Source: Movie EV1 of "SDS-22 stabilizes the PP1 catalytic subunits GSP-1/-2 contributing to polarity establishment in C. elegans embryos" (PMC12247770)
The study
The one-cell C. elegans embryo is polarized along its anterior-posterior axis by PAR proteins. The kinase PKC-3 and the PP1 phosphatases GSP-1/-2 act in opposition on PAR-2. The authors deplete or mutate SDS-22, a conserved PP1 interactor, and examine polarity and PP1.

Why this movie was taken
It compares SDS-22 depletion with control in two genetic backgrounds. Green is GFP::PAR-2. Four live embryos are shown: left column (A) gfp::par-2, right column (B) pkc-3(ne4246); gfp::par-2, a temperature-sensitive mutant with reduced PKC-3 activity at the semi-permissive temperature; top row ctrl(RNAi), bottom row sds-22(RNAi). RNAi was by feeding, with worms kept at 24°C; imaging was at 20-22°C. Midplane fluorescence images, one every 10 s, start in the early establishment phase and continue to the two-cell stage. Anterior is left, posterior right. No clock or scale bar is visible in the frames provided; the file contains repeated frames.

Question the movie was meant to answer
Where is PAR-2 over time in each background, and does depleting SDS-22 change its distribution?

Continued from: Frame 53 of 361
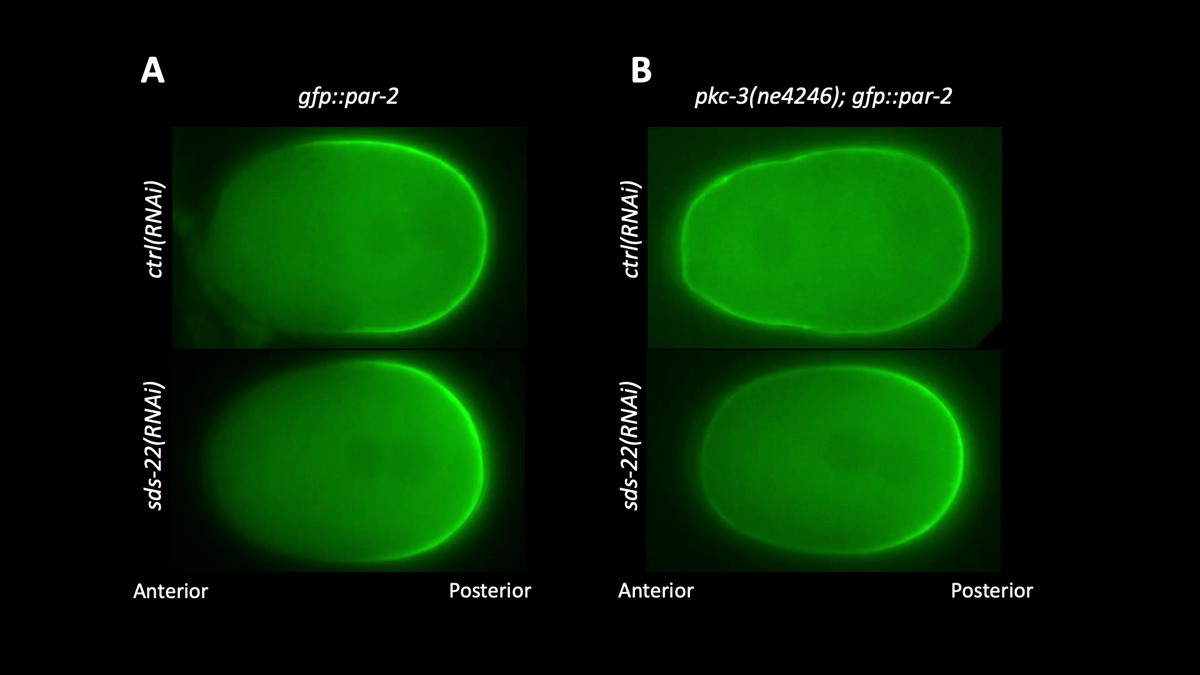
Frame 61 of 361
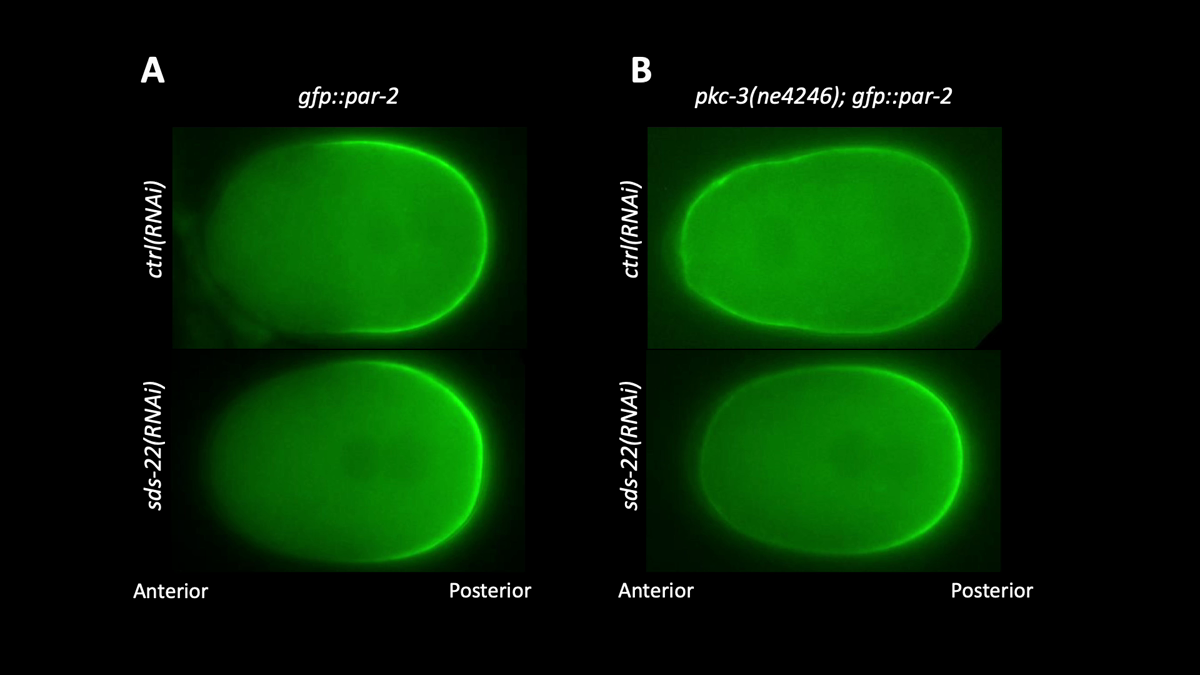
The three zygotes whose pronuclei have met hold them together rather than centring them. In gfp::par-2; sds-22(RNAi), the pair stays in the posterior half with no clear centration or rotation, while the posterior pole flattens under a strong PAR-2 coat, another shape fluctuation without PAR-2 loss. In pkc-3; sds-22(RNAi), the pair stays just posterior to the centre, its two pronuclei lined up along the long axis. PAR-2's posterior bias and weak anterior rim persist, so they are not confined to the period before the pronuclei meet.

The pkc-3 control still has its anterior pronucleus far forward. Its paired indentations broaden into a smoother waist, and its flat anterior face rounds but keeps a small inward fold, probably as actomyosin tension redistributes. PAR-2 remains continuous across both regions.

In the gfp::par-2 control, the pronuclei likewise stay side by side in the posterior half. The contour stays smooth and PAR-2 does not advance, supporting confinement without a deep furrow.

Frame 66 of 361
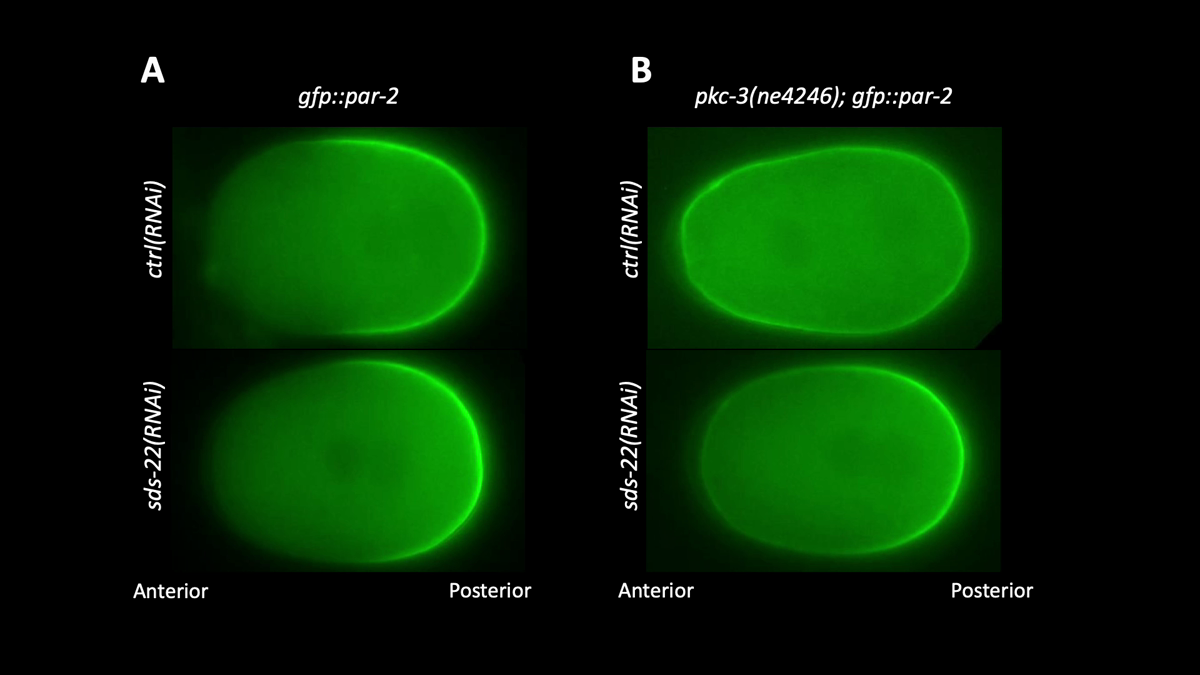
The joined pronuclei start centring in gfp::par-2; sds-22(RNAi). The darker, leading pronucleus steps toward the anterior by about a fifteenth of the cell's length and reaches the cell centre, with its partner close behind, and then the pair largely holds. From other work, dynein pulling on microtubules drives this step. SDS-22 depletion has therefore not blocked its onset here; the two pronuclei stay lined up along the long axis, so no rotation shows yet. PAR-2 keeps its posterior domain as the flattened pole rounds again.

The pkc-3 control's anterior pronucleus advances slightly further toward the posterior. Its waist relaxes, most clearly on one flank, and the anterior end becomes more tapered and blunt, so constriction is easing while PAR-2 still coats the whole cortex.

In the gfp::par-2 control, the trailing pronucleus shifts toward one flank, so the joined pair tilts off the long axis, probably the start of its rotation. A faint spot appears at the anterior pole, possibly a polar body coming into focus rather than PAR-2 loading, since the domain edge does not advance. In pkc-3; sds-22(RNAi), the pair stays put and PAR-2's posterior bias persists.

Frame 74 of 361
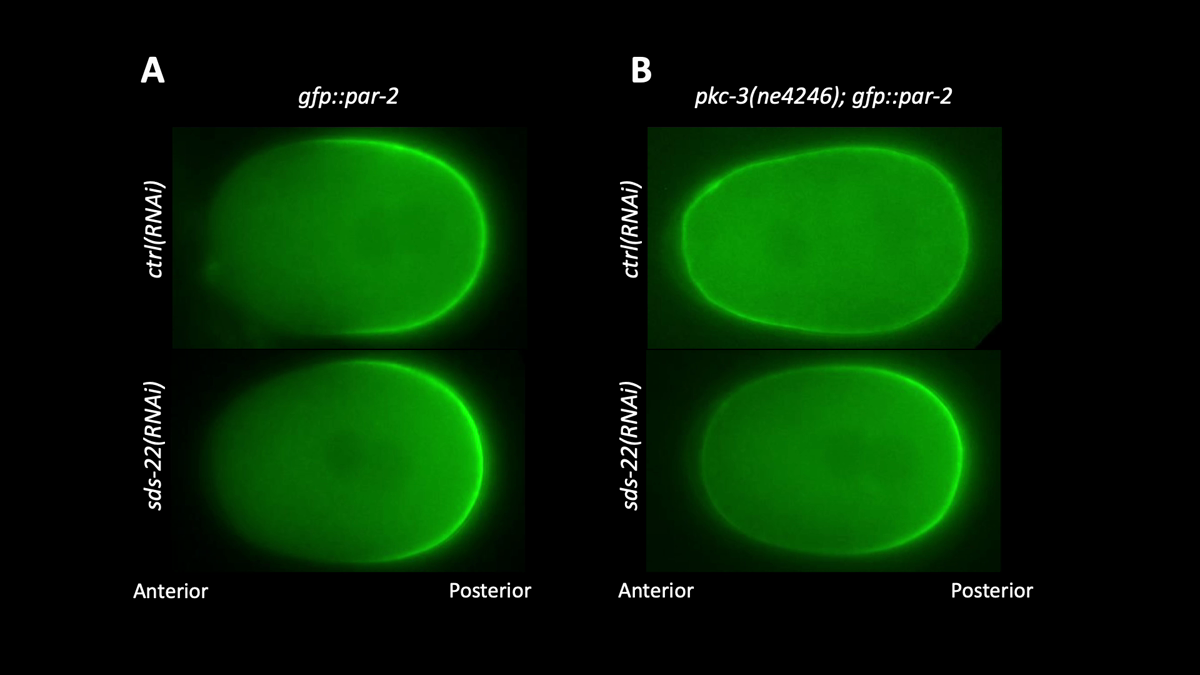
The pkc-3 control's pronuclei edge closer together: the anterior one moves slightly further toward the posterior, and the faint posterior one sits a little further inside its pole. Migration is therefore continuing, but the pronuclei are still well separated and the fast run seen in gfp::par-2; sds-22(RNAi) has not come. The anterior cortex smooths as its small inward fold disappears, and the waist stays shallow, so local contractility is probably easing. PAR-2 still coats the anterior pole as strongly as before, again arguing that folding does not produce that signal.

In the gfp::par-2 control, the tilted pronuclear pair moves slightly nearer the cell centre, perhaps the beginning of centring. The PAR-2 boundary holds, and the faint anterior spot persists without any PAR-2 spreading from it.

Both sds-22(RNAi) zygotes keep their pronuclear positions. PAR-2 stays posterior in gfp::par-2, and posteriorly biased with a weak anterior rim in pkc-3.

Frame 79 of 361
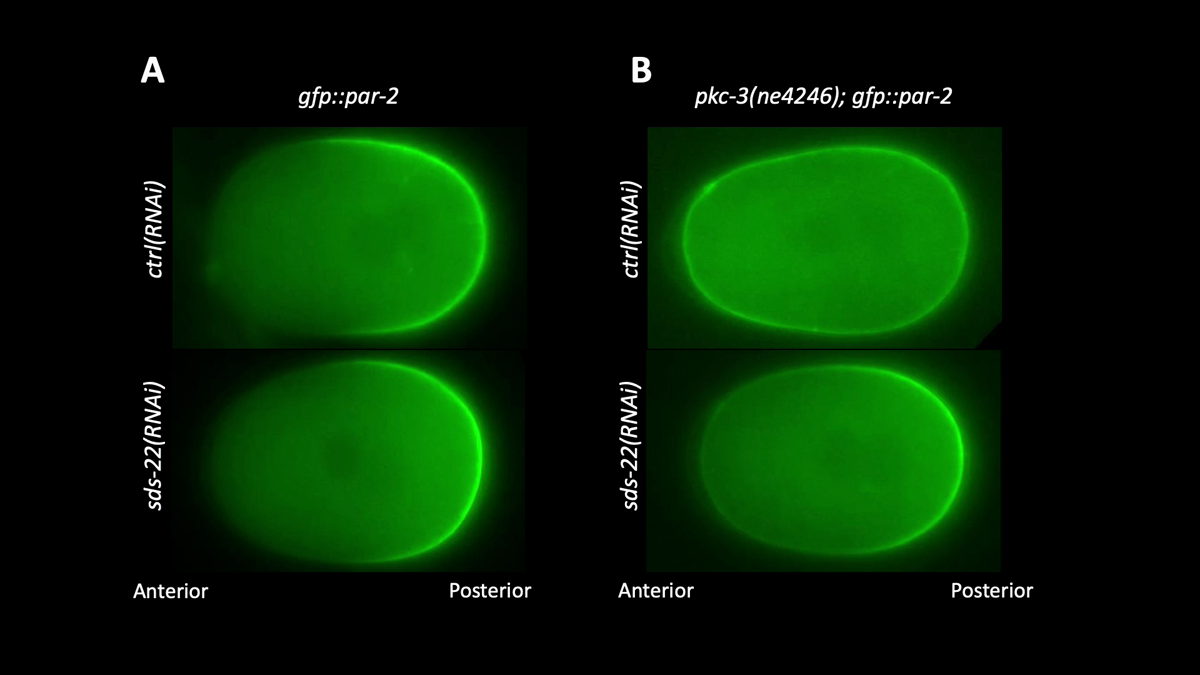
The pkc-3 control's pronuclei meet. The anterior one runs toward the posterior by about a tenth of the cell's length, in a quick step early in the interval and a smaller one late, and the posterior one moves inward to join it, so the two now lie nearly side by side just posterior to the cell centre. This comes later than in the other three zygotes, so this one did start earlier in development. The anterior cortex rounds, leaving a small bright fold on one flank, and PAR-2 still coats the whole rim, so meeting occurs without anterior exclusion.

In the gfp::par-2 control, the joined pair moves further toward the centre and stays tilted off the long axis. A faint spot appears on either side of it; these could be centrosomes, which from other work lie at the junction between the pronuclei, but they are too faint to identify. The PAR-2 boundary holds.

In gfp::par-2; sds-22(RNAi), the leading pronucleus holds near the centre while its partner grows fainter, through a focus shift or early loss of nuclear exclusion. In pkc-3; sds-22(RNAi), the pair takes a small step toward the anterior, so centring begins here too, while PAR-2's posterior bias does not clearly change.

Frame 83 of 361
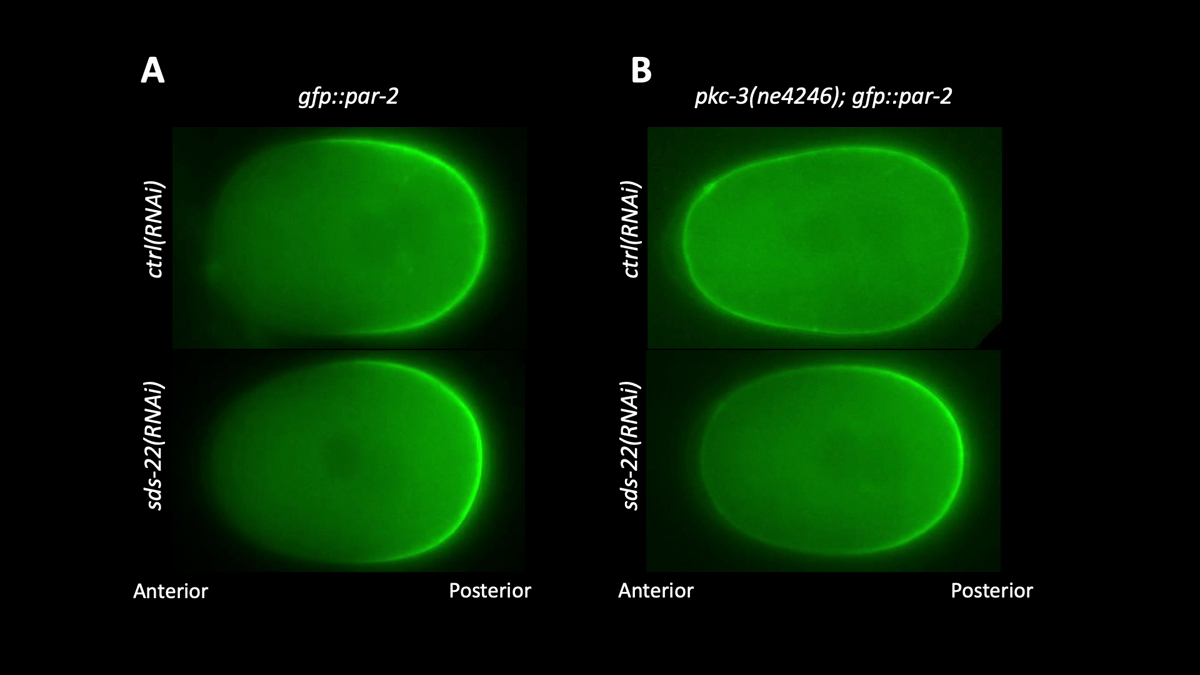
No time passes for the cells here: these frames repeat one camera image, so the stillness says nothing about whether migration or centration has slowed. The state is the one just reached, with pronuclei together in all four zygotes. In the pkc-3 control they have just met near the cell centre, with PAR-2 coating the whole cortex, including the small fold on the anterior flank.

In the gfp::par-2 control, the joined pair lies tilted in the posterior half with a faint PAR-2 spot to either side, still of uncertain identity. In gfp::par-2; sds-22(RNAi), the leading pronucleus is near the centre and PAR-2 keeps its posterior domain. The pkc-3; sds-22(RNAi) zygote retains its posterior PAR-2 bias and weak anterior rim.

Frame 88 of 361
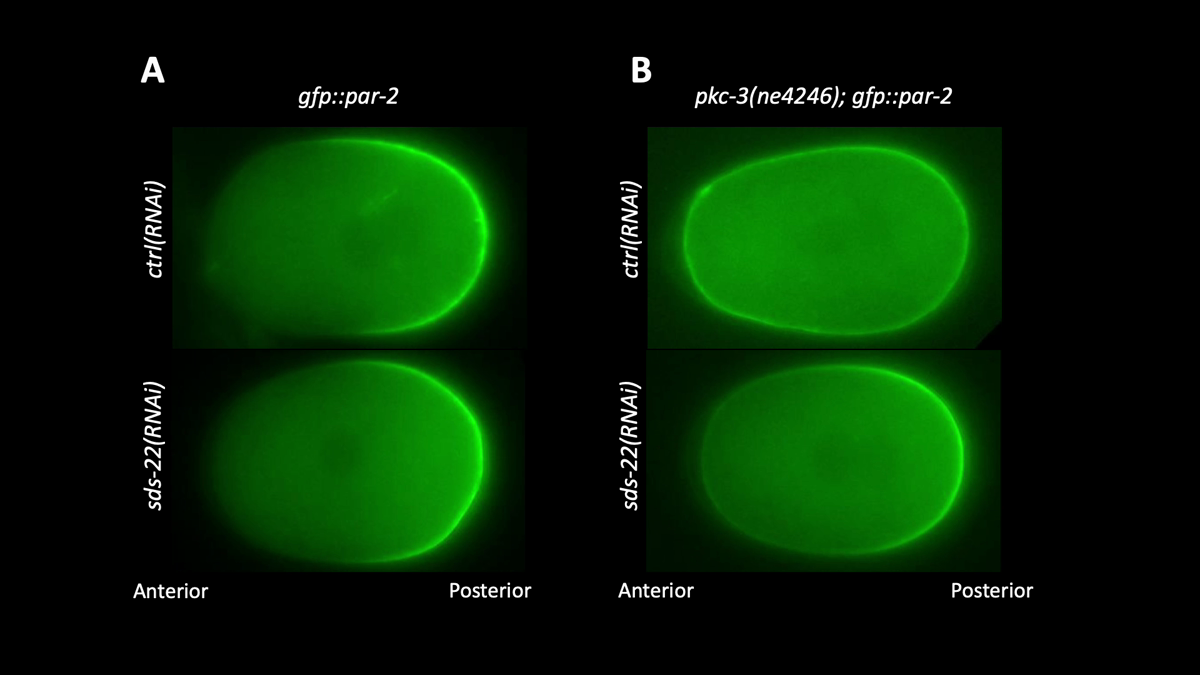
The gfp::par-2 control shows PAR-2 on thin structures inside the cell as well as on the cortex. Short streaks project inward from the posterior flank and pole. They are probably membrane tubules pulled in by cortical dynein on astral microtubules; in other one-cell embryos such invaginations point toward the spindle poles and often carry PAR-2, although they were seen mainly after the actomyosin cortex was weakened [PMC2924899]. PAR-2 can also bind microtubules. Two faint spots lie on opposite sides of the tilted pronuclear pair, where centrosomes would be expected. A longer oblique streak then appears beside the pronuclei as one spot fades, leaving it unclear whether this is a tubule or a centrosome-associated array. The posterior cortex brightens at the same time, so a better focus may contribute to what has become visible.

In the pkc-3 control, the anterior pronucleus closes up against the posterior one, so the pair is now clearly joined, just posterior to the cell centre and slightly tilted. PAR-2 still coats the entire cortex.

In pkc-3; sds-22(RNAi), the pair edges further toward the centre, still aligned along the long axis, and PAR-2 keeps its posterior bias. In gfp::par-2; sds-22(RNAi), the leading pronucleus holds and its partner can no longer be made out.

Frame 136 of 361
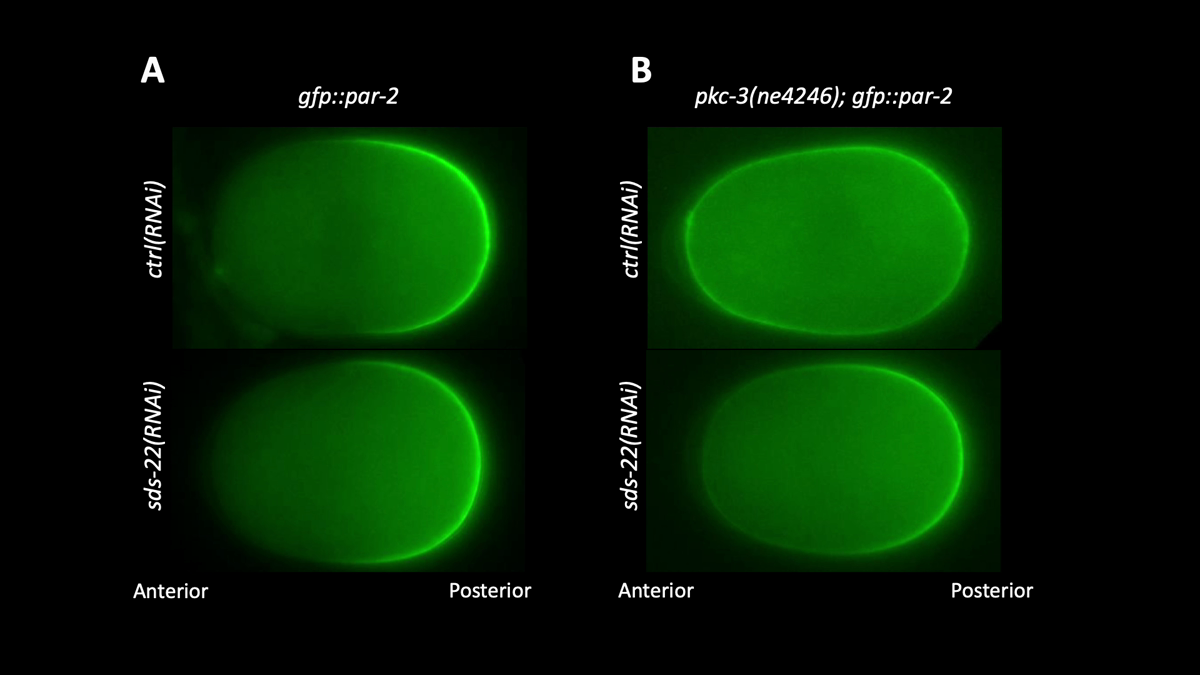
The zygotes are passing from pronuclear positioning into mitosis. In the gfp::par-2 control, the joined pair moves anteriorly to the cell centre and swings from oblique to nearly across the cell. This is the centration and rotation that, in other work, bring the centrosomes onto the long axis before the spindle forms. PAR-2 spots on either side of the pair come and go during the swing, as centrosomal signal might, then the nuclei lose their outline and become a vague band across the cell. The inward streaks are gone too, so these internal PAR-2 structures are transient. PAR-2 also becomes more concentrated toward the posterior pole, and the edges of its domain weaken and draw back slightly, though a focus change could contribute.

The pkc-3 control's joined pair also moves toward the centre and turns oblique before blurring. Its waist and anterior fold smooth out. PAR-2 still encircles the cell, but the posterior cortex is now somewhat brighter than the anterior, so entering mitosis brings a weak bias rather than exclusion.

In both sds-22(RNAi) embryos, the nuclei fade earlier, first in gfp::par-2, then in pkc-3; sds-22(RNAi), where the pair stays along the long axis until it fades. Nuclear envelope breakdown probably lets cytoplasmic PAR-2 in, though defocus could contribute. In pkc-3; sds-22(RNAi), the anterior rim looks fainter, but the cytoplasm dims too, so selective loss is unproven.

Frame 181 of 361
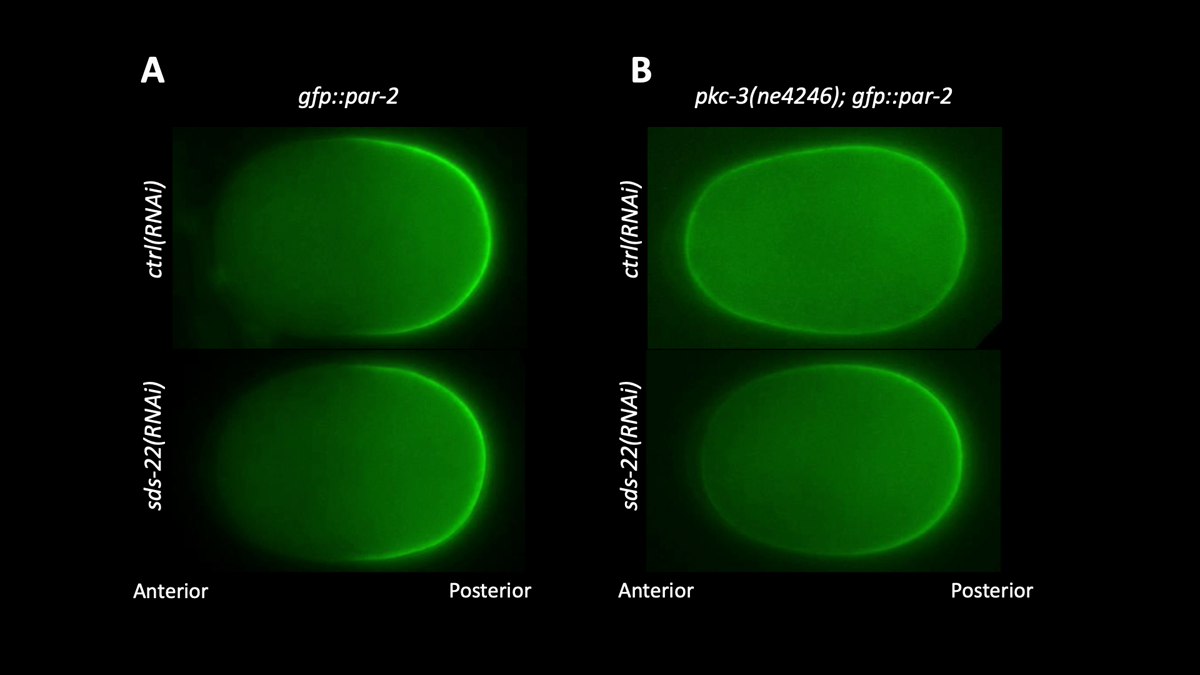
All four zygotes appear to be in mitosis, and polarity is being maintained: the PAR-2 patterns hold, and no cytokinetic furrow has formed. In the pkc-3 control, the vague PAR-2-poor central zone lingers and then fades almost into the cytoplasm. This fits nuclear envelope breakdown and mixing, so that nucleus probably opened later than the others, though defocus could contribute. Its whole rim dims along with the cytoplasm, a little faster at the anterior pole than posteriorly, so its weak posterior bias is kept or slightly increased. PAR-2 still encircles the cell, so weak PKC-3 has not regained anterior exclusion.

In gfp::par-2; sds-22(RNAi), the posterior end tapers late in the interval as the cell shifts slightly that way. Spindle forces might contribute, but drift or focus could too, as no spindle is visible. PAR-2 stays posterior there and in its control.

In pkc-3; sds-22(RNAi), the posterior bias persists and the anterior rim remains faint but detectable. That fits PKC-3 having the upper hand when SDS-22 is depleted, but general dimming still prevents a claim of progressive anterior loss.

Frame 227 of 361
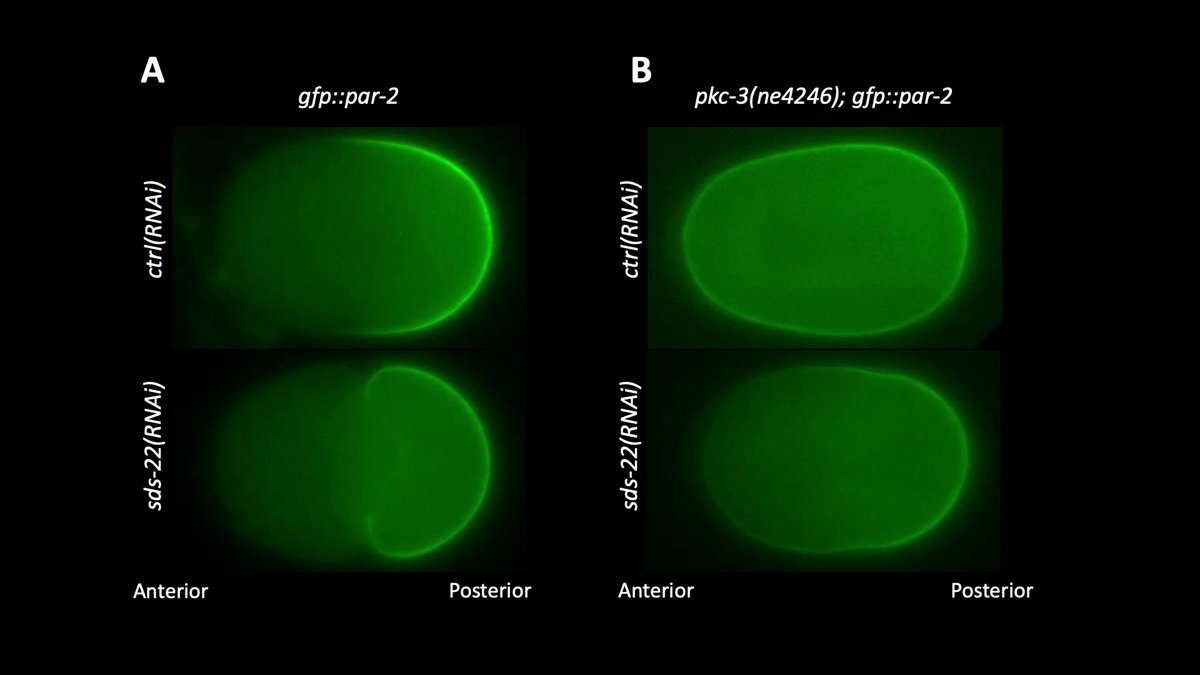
The gfp::par-2; sds-22(RNAi) zygote enters cytokinesis. Its tapered posterior rounds up, shoulders form on both flanks, and a furrow then deepens inward, as expected if an actomyosin ring is constricting after anaphase. The furrow lies somewhat posterior to mid-cell, near the PAR-2 domain edge, and PAR-2 lines its posterior face as cortex folds in. SDS-22 depletion has therefore blocked neither furrowing nor posterior inheritance of PAR-2 here. The posterior rim thins and dims, but bleaching or changing membrane geometry could explain that.

The pkc-3; sds-22(RNAi) zygote begins later, with shallow dents on both flanks, again posterior to the middle. PAR-2 is clearest behind them and barely detectable at the anterior pole, so its bias carries into cytokinesis, consistent with reduced PP1 support.

Neither control has furrowed. For the pkc-3 control this fits its late pronuclear meeting. The gfp::par-2 control, however, met its pronuclei at nearly the same time as its sds-22(RNAi) counterpart, so a different starting stage does not explain its delay; embryo-to-embryo variation or a faster passage through mitosis in the depleted embryo could. PAR-2 stays posterior in gfp::par-2 and still encircles the pkc-3 control.

